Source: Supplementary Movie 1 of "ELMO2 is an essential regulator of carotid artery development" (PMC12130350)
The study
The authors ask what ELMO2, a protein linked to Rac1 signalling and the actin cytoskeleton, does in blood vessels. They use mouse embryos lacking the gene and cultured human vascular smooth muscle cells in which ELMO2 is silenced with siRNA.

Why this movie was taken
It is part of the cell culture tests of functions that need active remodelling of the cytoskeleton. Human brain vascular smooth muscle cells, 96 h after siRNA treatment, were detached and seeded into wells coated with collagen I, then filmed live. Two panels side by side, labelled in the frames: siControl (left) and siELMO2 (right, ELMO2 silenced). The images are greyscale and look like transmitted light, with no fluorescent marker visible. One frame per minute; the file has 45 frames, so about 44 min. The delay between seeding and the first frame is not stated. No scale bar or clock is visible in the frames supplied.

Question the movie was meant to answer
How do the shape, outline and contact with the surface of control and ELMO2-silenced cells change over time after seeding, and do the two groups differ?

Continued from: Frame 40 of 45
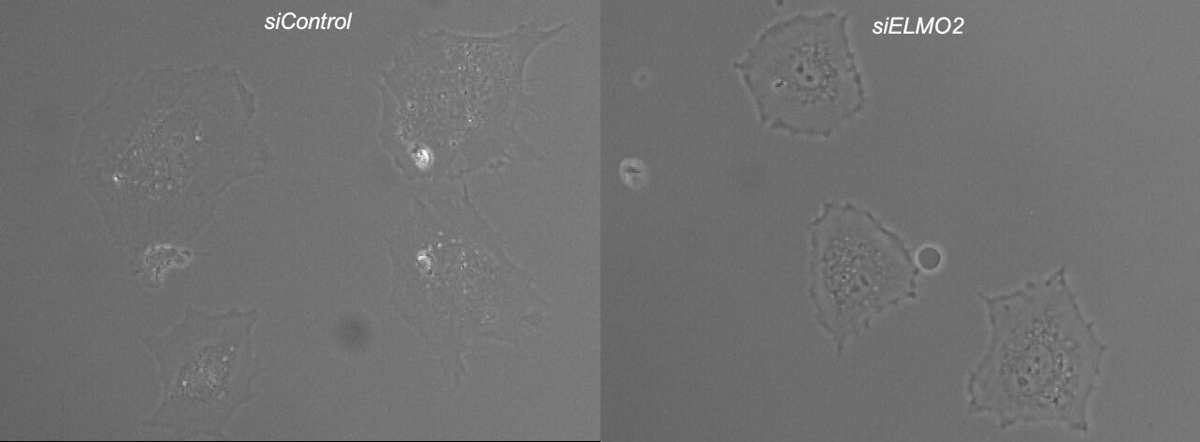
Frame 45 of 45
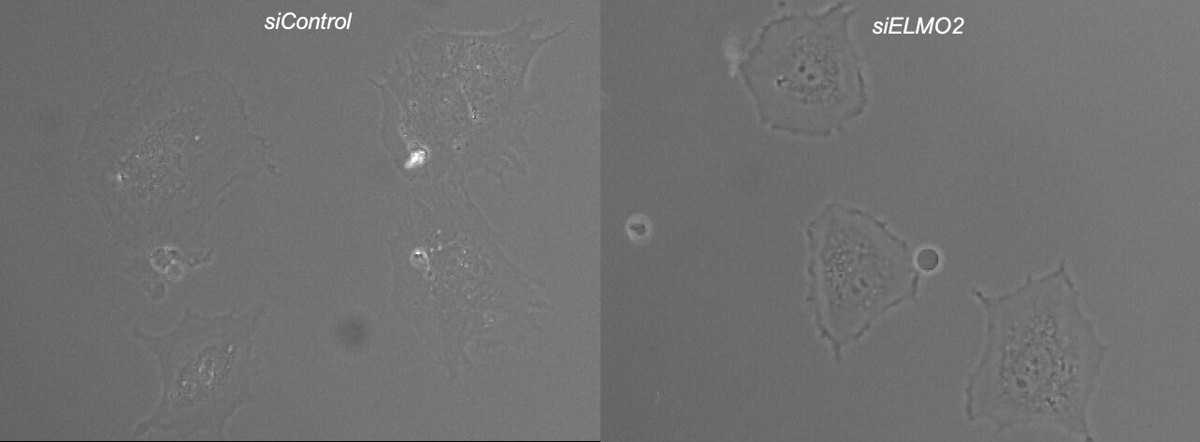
Both groups end the movie anchored to the collagen, differing more in edge form than in final size: the controls are very thin, faint-edged sheets, the ELMO2-silenced cells clearly bordered polygons. The two largest controls remain bigger than any silenced cell, but the lower-right silenced cell now nearly matches the mid-right control and exceeds the smallest control by about half, and the other two are about the smallest control's size. In the silenced cells, tension still appears to be smoothing the edge: the lower-right cell loses remaining bulges for straighter or concave sides between sharp corners, and the middle cell keeps its pointed lower tip. None has the controls' nearly transparent margin. The pale material at the upper cell's side in the last frame appears abruptly, so it is probably drifting debris.

The controls hold their area while parts stay active. The largest cell's raised cluster opens into a rounded bulge, then shrinks to a bright clump within five minutes, as in a bleb filling and retracting. The upper-left cell's late ridge fades, so that protrusion was brief.

Silencing thus appears to delay spreading and prolong blebbing without abolishing adhesion or contractility. Weak Rac1-driven protrusion fits, but so does slow adhesion; Rac1 is not measured and cells are few.

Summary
Detached smooth muscle cells spread by binding collagen, probably through integrins, pushing out actin-rich membrane and anchoring it against myosin tension. ELMO2 is thought to support the push through DOCK proteins and Rac1. At 0 min (frame 1) both groups were compact, with mobile, bleb-like margins. Two controls grew thin, organelle-poor sheets from about 3 min and surrounded themselves with them by 5–7 min; the other two lagged, blebbing first. All four had begun by about 11 min and had sheets by 17 min, although the largest kept a thick side that shrank gradually. After about 19 min three controls gained under a tenth in area and the largest about a fifth, as they became more angular, probably under tension between adhesions.

ELMO2-silenced cells widened slowly from the start, as thick, lobed bodies. Each kept blebbing for a different time: the middle cell replaced its beaded rim with shallow arcs by about 27 min, the upper and lower-right cells only at about 35–40 min. From 19 to 44 min the middle and lower-right cells gained about half in area and the upper about a tenth. Silencing therefore delayed spreading and changed its form without abolishing attachment or contractility.

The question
The groups differ, and the movie answers the question partly. From similar compact shapes (frame 1), controls formed broad, nearly transparent sheets early (frames 6 and 20), while silenced cells stayed thick, lobed and beaded (frames 6–20). By frame 20, controls covered roughly 1.7–3.4 times their starting outline and silenced cells roughly 1.2–1.7 times; two of those controls had started smaller than any silenced cell. Silenced cells later flattened and gained smooth, cornered edges (frames 28–45).

Timing and edge form differ most clearly. Final area overlaps: the lower-right silenced cell ends about half larger than the smallest control and close to the mid-right one, and was still growing. Contact is only inferred from flattening and corners, so delayed attachment and weak protrusion cannot be separated; in epithelial cells, inhibiting Arp2/3 impaired both (PMC4072770). Four and three cells, unequal starting sizes, unknown seeding delay, cells reaching the field edge and possible focus differences between panels limit the comparison. Rac1 and adhesion were not measured.

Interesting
Blebbing preceded sheets in the two late controls and lasted longer in silenced cells. ELMO2 may help cells switch from pressure-driven to actin-driven protrusion. Rac loss alone may not explain this, since Rac-deficient fibroblasts spread without lamellipodia or noticeable blebbing (PMC3817791); weak adhesion or weak membrane-to-cortex attachment could add to it. I am moderately sure of the sequence, less of the cause. Imaging membrane and F-actin together, with a Rac1 sensor, paxillin and siRNA-resistant ELMO2 rescue, would test it.

Silenced cells ended with crisp, dark, concave borders, unlike the faint control edges. Their margins may be thicker or bounded by contractile actin bundles, like those seen between attachment points in Rac-deficient fibroblasts (PMC3817791). Confidence is low to moderate, since focus could contribute. Staining F-actin, phosphorylated myosin and paxillin, with interference reflection imaging and mild ROCK inhibition, would separate tension, adhesion and thickness.

The largest control kept a raised, changing cluster on one side from about 20 min onward, although the rest had spread. This could be a local contractile, weakly attached zone or stored membrane. I am fairly sure it persisted, unsure what it is. Confocal imaging of membrane, myosin and ezrin, plus local myosin inhibition, could distinguish these.

